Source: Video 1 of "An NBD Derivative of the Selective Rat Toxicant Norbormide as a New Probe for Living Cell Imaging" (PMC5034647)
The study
Norbormide (NRB) is a compound that constricts peripheral arteries selectively in rats. The authors attached a small green fluorophore (nitrobenzoxadiazole, NBD) to it, making NRB-AF12, and study how this fluorescent derivative behaves in NRB-sensitive and NRB-insensitive living cells.

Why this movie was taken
It is part of the basic description of the dye's behaviour in living cells. Living LX2 cells (a human immortalized hepatic stellate cell line, NRB-insensitive) are exposed to 500 nM NRB-AF12. Green is the fluorescence of NRB-AF12, the only channel shown; no separate organelle, nuclear or membrane marker is present, and no structure is labelled in the frames. Single panel, one focal plane, one image every 10 s for about 5 min; the printed clock runs from 00:00:00 to 00:04:50 (30 frames). The methods describe live imaging on a heated stage at 37°C with a spinning disk confocal, 60x objective and 500 ms exposures for time-lapse. Scale bar 10 µm.

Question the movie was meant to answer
Does the green signal in the cells change during exposure to the dye, and if so, over what time and where?

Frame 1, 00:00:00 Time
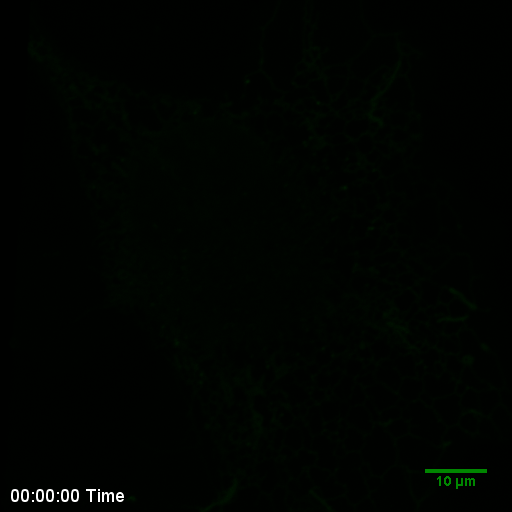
This LX2 cell, a human hepatic stellate cell line, is starting to take up NRB-AF12, a norbormide derivative carrying an NBD fluorophore. NBD generally fluoresces weakly in water and more strongly in a hydrophobic setting, so the signal probably reports dye in lipid-rich surroundings more than dye free in the medium. A small lipophilic molecule like this could cross the plasma membrane and partition into internal membranes. The experiment asks how fast it accumulates, and where, in a norbormide-insensitive cell.

Labelling is very faint, visible only after strong brightening, yet the dye has already reached membranes inside the cell. In the thin periphery it outlines a polygonal mesh of fine tubules meeting at three-way junctions, the typical architecture of peripheral endoplasmic reticulum (ER); in other LX2 cells this dye overlaps almost completely with ER-Tracker (PMC6168047). The thick centre, where ER is normally densest, is still fainter than these tubules, so the thin margin is ahead in loading. The smoother rounded area in the upper cell body is probably the nucleus; its haze could be out-of-focus membrane above and below. Short rods are the brightest structures and probably mitochondria, and scattered puncta could be lipid droplets or endosomes/lysosomes, but no marker confirms any of these. No continuous bright rim marks the plasma membrane, so internal membranes already dominate the signal.

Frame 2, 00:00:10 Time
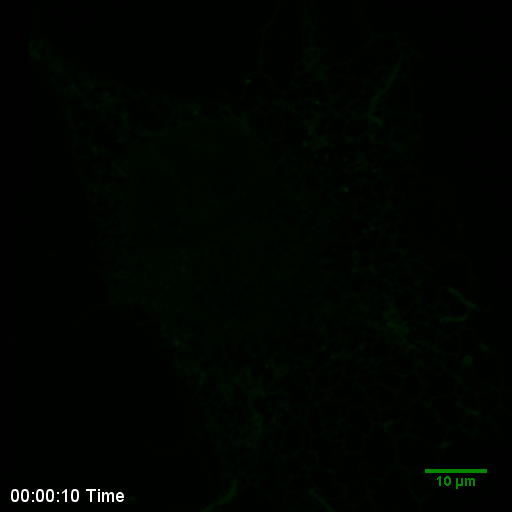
The cell is taking up NRB-AF12 quickly, and the thick centre that lagged is now catching up. In ten seconds the signal in the crowded cytoplasm beside the probable nucleus roughly doubles, while the peripheral ER-like tubules gain about a third and the bright rods about a quarter. The dark surroundings hardly change, so the dye is partitioning into cell membranes rather than raising the background. The mesh stays sharp and in register, which makes a focus shift an unlikely cause.

The dye is adding to structures it had already reached, with no new compartment appearing. Small puncta in the central cytoplasm and over the probable nucleus, barely discernible at the start, brighten together with the haze around them, as expected if a small lipophilic molecule equilibrates among neighbouring internal membranes. Because the rods and the broad layout of the network hold their places, redistribution of organelles does not explain the rise. The uneven gain suggests that thin parts of the cell, with much surface for little volume, fill before the thick cell body; finer ER remodelling cannot be judged at this signal level.

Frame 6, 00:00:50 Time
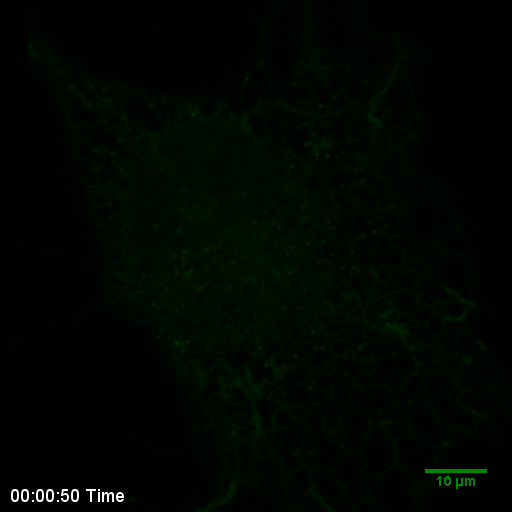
The cell keeps loading NRB-AF12, and the gain is greatest in the thick central cytoplasm beside the probable nucleus. Signal there about triples through these 40 s, climbing at every step while the surroundings stay dark, so uptake is continuous rather than a single jump.

Dozens of small puncta become easy to see in the central haze from about 30 s, and several brighten in place. Two fixed puncta over the probable nucleus keep nearly the same contrast against the haze around them, so they are existing organelles filling in step with their surroundings rather than vesicles arriving with dye. Lipid droplets, which stellate cells often contain, would suit a lipophilic NBD dye; endosomes or lysosomes remain possible. Direct partitioning from neighbouring membranes or cytosol seems likelier than endocytic delivery: uptake of a related norbormide dye by LX2 cells was unaffected by a dynamin-dependent endocytosis inhibitor (PMC6168047).

The peripheral ER-like tubules and probable mitochondria brighten by roughly 40–50%, much less than the centre but from a head start. The mesh remains connected. Near the cell edge, the end of one rod turns up toward a second, separate rod, with no obvious organelle disruption.

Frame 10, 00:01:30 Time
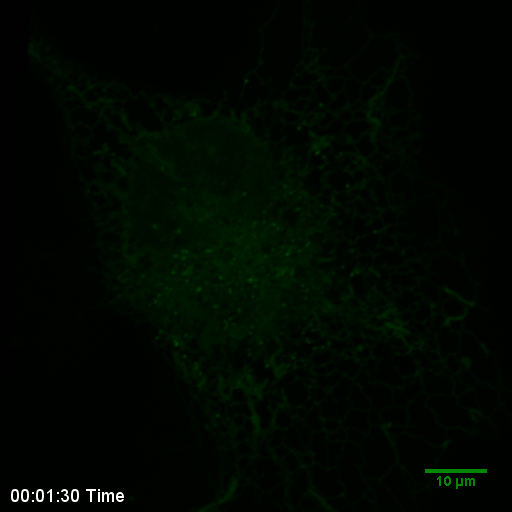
The cell continues to load NRB-AF12, most strongly in the central cytoplasm beside the probable nucleus. Haze and puncta there brighten by about 60% over these 40 s, with no sudden step. The peripheral ER-like tubules still gain about a fifth and the probable mitochondria somewhat less, so the thin periphery has not stopped filling; it started ahead and adds less signal. Greater membrane depth at the centre could also contribute to the difference.

The probable nucleus gains less than the cytoplasm beside it and now stands out as a dimmer oval, as expected for a dye that favours membranes and lipid over nucleoplasm.

Many puncta stay near their earlier positions as they brighten in proportion to the haze, again favouring the filling of existing organelles. Their clustering beside the nucleus makes Golgi elements or endosomes/lysosomes, which often gather there, as plausible as the lipid droplets I favoured earlier.

Some peripheral tubules shift, and one end of the hooked rod near the cell edge bends the other way, so organelles remain mobile within a connected network.

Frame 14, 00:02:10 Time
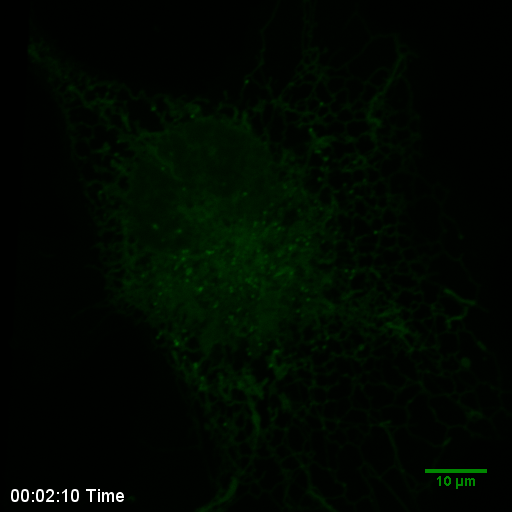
The cell is still accumulating NRB-AF12, with no sign of a plateau in the central cytoplasm. The haze there rises gradually and is now strongest in a patch just beside the probable nucleus, with puncta scattered through and around it. In many cells the Golgi and recycling or late endosomes gather around the centrosome in such a place, so this patch probably reflects crowded membranes there plus dense ER; cell thickness could still contribute.

Several bright puncta keep nearly the same positions as they brighten, while others shift or change neighbours between frames. Existing organelles filling with dye still fits best, though small vesicles moving or leaving focus would explain the turnover.

The peripheral ER-like mesh gains little but remains connected as individual tubules rearrange. The hooked probable mitochondrion flexes without fragmenting, so dye loading has not visibly disrupted either network.

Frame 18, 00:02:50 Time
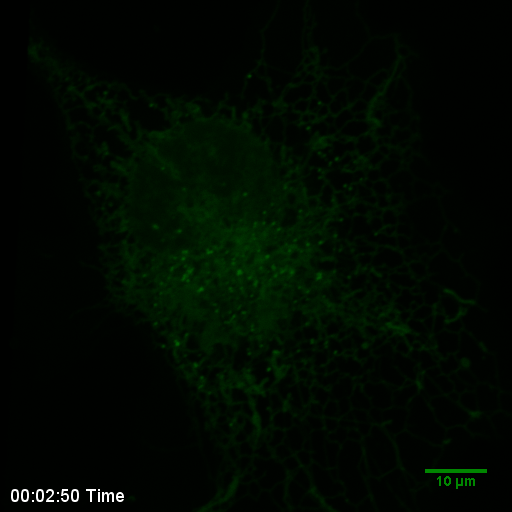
The cell is still loading NRB-AF12, and haze and puncta beside the probable nucleus rise together. The central cytoplasm gains nearly a fifth over these 40 s and the peripheral ER-like tubules about a tenth, so uptake is slowing but continues throughout the cell. Fixed puncta keep their contrast against the haze, as expected if dye moves freely between these organelles and the membranes around them.

One punctum behaves differently. Between 02:30 and 02:40 a compact spot near the middle of the patch nearly doubles in brightness while the haze around it barely rises, and then stays bright. A loose group of puncta about 1 µm away disappears from its place in the same interval. Small organelles have therefore probably moved and bunched together there, or come into focus, rather than one organelle suddenly filling with dye.

Other puncta differ in mobility too. Several beside and over the nuclear region hardly move, while those in the thinner cytoplasm on the nucleus's other flank change arrangement between frames: a tight group is bright at 02:40 and looser and dimmer by 02:50. Such mobility suits vesicles or small lipid droplets carried along microtubules, but 10 s sampling cannot establish their paths or identity.

The peripheral mesh stays connected as tubules shift, and the hooked probable mitochondrion remains intact.

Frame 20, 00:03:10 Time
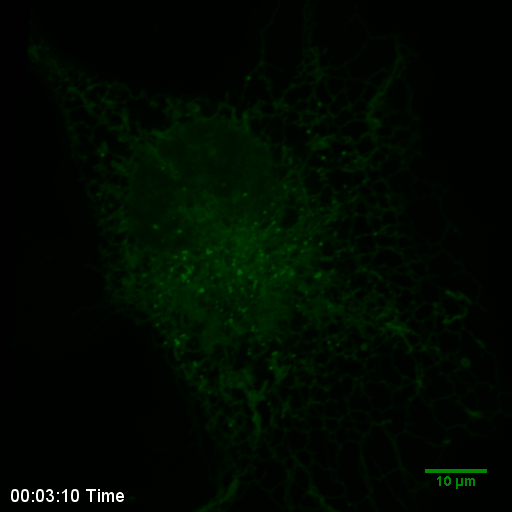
The cell goes on loading NRB-AF12, more slowly. The central cytoplasm gains about 6% over these 20 s, rising at each step and well beyond frame-to-frame flicker, and the peripheral ER-like tubules rise as well. The gain per frame is under half of that in the first minute, as expected while the cell approaches, but has not reached, balance with the medium. The very brightest puncta now sit at the top of the display range, so their steady appearance says little about filling.

Organelle movement continues alongside. One cluster of puncta beside the probable nucleus loosens into a ring-like arrangement by 03:10, while the prominent punctum in the middle of the patch and the pair over the nuclear region hold position. Puncta in the thinner cytoplasm on the nucleus's other flank rearrange again. This fits separate small organelles, some tethered and others moving.

Strands and puncta now line up outward from the patch, as they might along microtubules radiating from a nearby centrosome, though neither is labelled. The peripheral mesh stays connected as tubules shift. The longer rod beside the hooked probable mitochondrion buckles at 03:00–03:10, and both rods change outline without clear fragmentation.

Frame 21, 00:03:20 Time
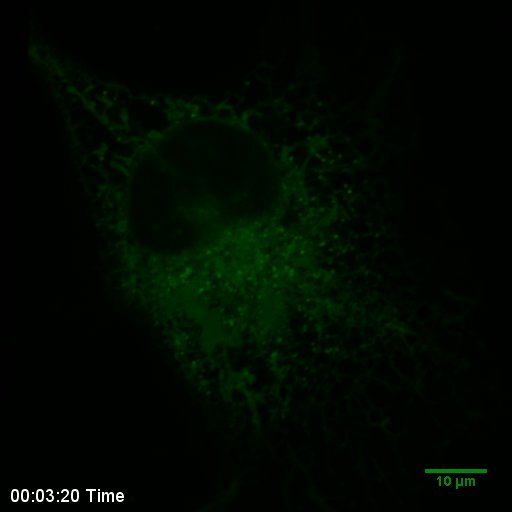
The cell has not reorganised in these 10 s. The focal plane has shifted, probably upward from the thin basal layer to mid-nucleus, so brightness across this step cannot measure uptake. The peripheral ER-like mesh and the hooked probable mitochondrion fade together as the thicker cell body sharpens, which fits defocus better than dye loss or ER collapse.

The new plane supports the nuclear identification: a dark interior bounded by a thin labelled rim. The rim is probably the nuclear envelope, which is continuous with the ER, so dye in ER membrane could spread into it. NRB-AF12 therefore seems largely excluded from nucleoplasm. The earlier haze and paired puncta over the nucleus probably came mostly from cytoplasm beneath it; a faint internal streak may be an envelope fold.

The punctum-rich patch sits against a nuclear indentation, a common Golgi/centrosome site. Smoother labelled areas beyond it may be densely packed ER sheets, though they could have been present before and simply out of focus.

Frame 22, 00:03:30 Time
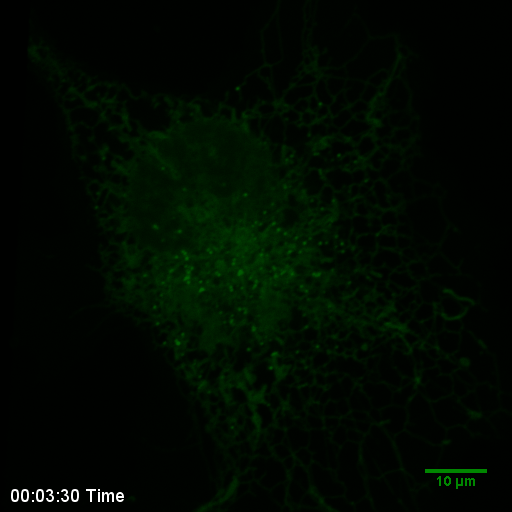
The cell's peripheral ER-like mesh and hooked probable mitochondrion reappear connected and intact as focus returns toward the basal layer. Their return within 10 s confirms that their fading at 03:20 was a change of plane, not dye loss or organelle collapse.

The probable nucleus again carries a diffuse veil in place of its dark interior and thin rim. This plane probably grazes the lower nuclear envelope and the ER beneath it, so the veil need not mean dye entering nucleoplasm. The oblique streak is clearer here, placing it nearer the nuclear underside: an envelope groove or an underlying ER element would fit.

The puncta are crisp again, including the pair beneath the nucleus, so many of these small organelles probably lie low in the cell. The smoother areas beyond the patch persist but lose definition, suggesting that they extend higher up.

Brightness across the last step reflects focus, but 03:10 lies in nearly the same plane as this frame. Compared with it, the central cytoplasm and nuclear veil are about 4–5% brighter, so NRB-AF12 loading has continued through the defocused moment. Since 03:10 the hooked probable mitochondrion has also smoothed into an open arc facing its neighbour, a real shape change within 20 s.

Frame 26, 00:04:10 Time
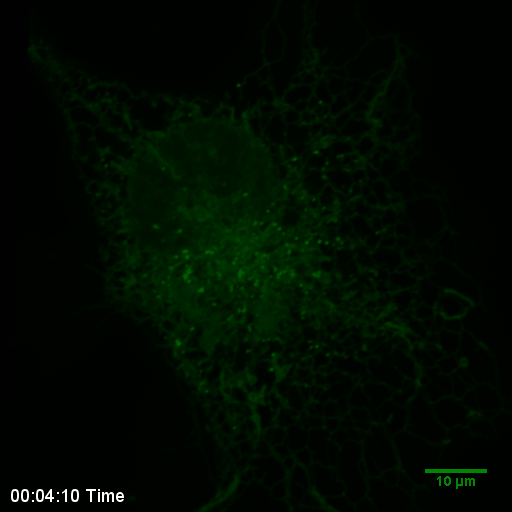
The cell is still loading NRB-AF12, at a declining rate. Over these 40 s the central cytoplasm gains about 8%, rising at every step, and the peripheral ER-like tubules and nuclear veil creep up as well; the central gain is about a third of that between 00:10 and 00:50. The mesh stays sharp, so focus does not explain the rise. This gradual flattening fits dye approaching balance between medium and membranes, although NBD photobleaching could offset part of the entry.

Organelle traffic continues. The loosened ring of puncta beside the nucleus draws into a compact, irregular cluster by about 03:50 and stays that way, as tethered endosomes/lysosomes or lipid droplets might; fusion cannot be resolved. Puncta on the nucleus's other flank keep rearranging, while the pair beneath the nucleus holds still.

The hooked probable mitochondrion keeps its open arc. It and the separate straighter rod facing it enclose a round space, with thin ER-like tubules helping to complete the outline, so this is not one rod curling into a ring. Nearby, a solid round body roughly 1.5 µm across shows a dimmer centre at 04:00–04:10. A rounded mitochondrion or a vesicle labelled at its membrane could look so, but a small tilt or focus change could too. Neither rod visibly fragments, and the mesh stays connected.

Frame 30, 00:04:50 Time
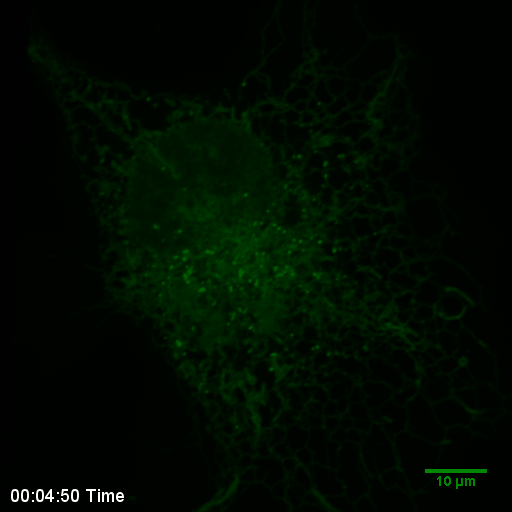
The cell is still gaining NRB-AF12 slowly. Over these 40 s the central cytoplasm rises about 4–5%, a little at every step, and the peripheral ER-like tubules and nuclear veil by about 4%. The central rate is about a fifth of that between 00:10 and 00:50, so uptake is approaching a plateau without having reached it; photobleaching could hide some entry. In LX2 cells a BODIPY-labelled norbormide reached its plateau only at 30 min (PMC6168047), so continued slow loading would not be surprising. Over the whole movie, about four fifths of the visible gain came in the first three minutes, in the periphery as well as beside the nucleus, where the absolute gain was largest.

Organelles keep moving during this slow filling. Puncta at the patch's outer edge and on the nucleus's flank change spacing and alignment, while the pair beneath the nucleus and the compact cluster hold position, so mobile and tethered populations persist.

The two probable mitochondria near the cell edge remain separate, one a thick bent rod and the other an arc whose circle is closed by a thinner ER-like tubule. The round body nearby now shows a clear ring with a dimmer centre, so dye favours its boundary; its identity is unknown. ER-like tubules rearrange but stay connected, with no obvious fragmentation or blebbing.

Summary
NRB-AF12 probably enters this LX2 cell by crossing the plasma membrane and partitioning into internal membranes, where NBD generally fluoresces more strongly than in water. At 00:00 the dye already faintly marks a polygonal tubule network with the architecture of peripheral ER, plus brighter rods that are probably mitochondria, while the thick centre is fainter. Within seconds the cytoplasm beside the nucleus catches up and then overtakes the periphery; its signal reaches half its final level at about 01:30 and about four fifths by 02:50. Puncta there brighten in step with the haze around them, as existing organelles filling with dye would. The probable nucleus stays dimmer, and a brief focus shift at 03:20 shows a dark interior inside a thin rim, so the dye is largely excluded from nucleoplasm. Loading slows steadily but is still rising at 04:50, at about a fifth of its early rate. Throughout, ER-like tubules rearrange but stay connected, probable mitochondria bend and some puncta move, with no obvious fragmentation or blebbing.

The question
Yes: cell fluorescence increases throughout exposure, fast at first and progressively more slowly, without reaching a plateau in 5 min. The largest gain is in the cytoplasm and puncta beside the nucleus; the peripheral ER-like network, labelled from the start, rises more modestly but slows over a similar time. Comparing 00:00, 01:30 and 02:50 shows the rise; 03:30 and 04:50 show the slower continuation; 03:20 is out of plane and unusable for intensity, and the brightest late puncta reach the top of the display range. The movie answers whether, when and roughly where clearly, but only partly identifies compartments, since no organelle marker is present. The moment of dye addition is not shown, so the true start of uptake is unknown, and photobleaching or cell thickness could distort the slowing and the apparent central preference.

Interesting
1. The thin margin leads and the thick centre follows, yet fixed puncta keep the same contrast against nearby haze from the first frames. Exchange between puncta and their surroundings may be faster than the supply of dye to that region, so entry or spread would set the pace. I am fairly sure of the order, unsure of the cause. In LX2 cells a related dye's entry resisted dynasore (PMC6168047), which argues against dynamin-dependent endocytosis. Test with compartment markers, z-stacks, and photobleaching recovery of single puncta.

2. No continuous bright plasma-membrane rim appears, though the dye probably crosses that membrane. Lack of plasma-membrane staining was also reported for NRB-AF12 in LX2 cells (PMC6168047). It may favour the lipid composition of internal membranes, or bind proteins there. Confidence in the absence is moderate here, because a plane low in the cell shows little side membrane; the cause is a guess. Test with a plasma-membrane marker in z-stacks, competition with unlabelled norbormide, and an NBD-only control.

3. Puncta include nearly fixed and mobile groups: the pair beneath the nucleus holds still while those on its flank rearrange, and one bright spot forms abruptly at 02:40 as a neighbouring group disappears. They could be different organelles, or one type differently tethered to microtubules. The mobility difference is fairly certain, its basis a guess. Test with faster imaging, organelle markers and nocodazole.

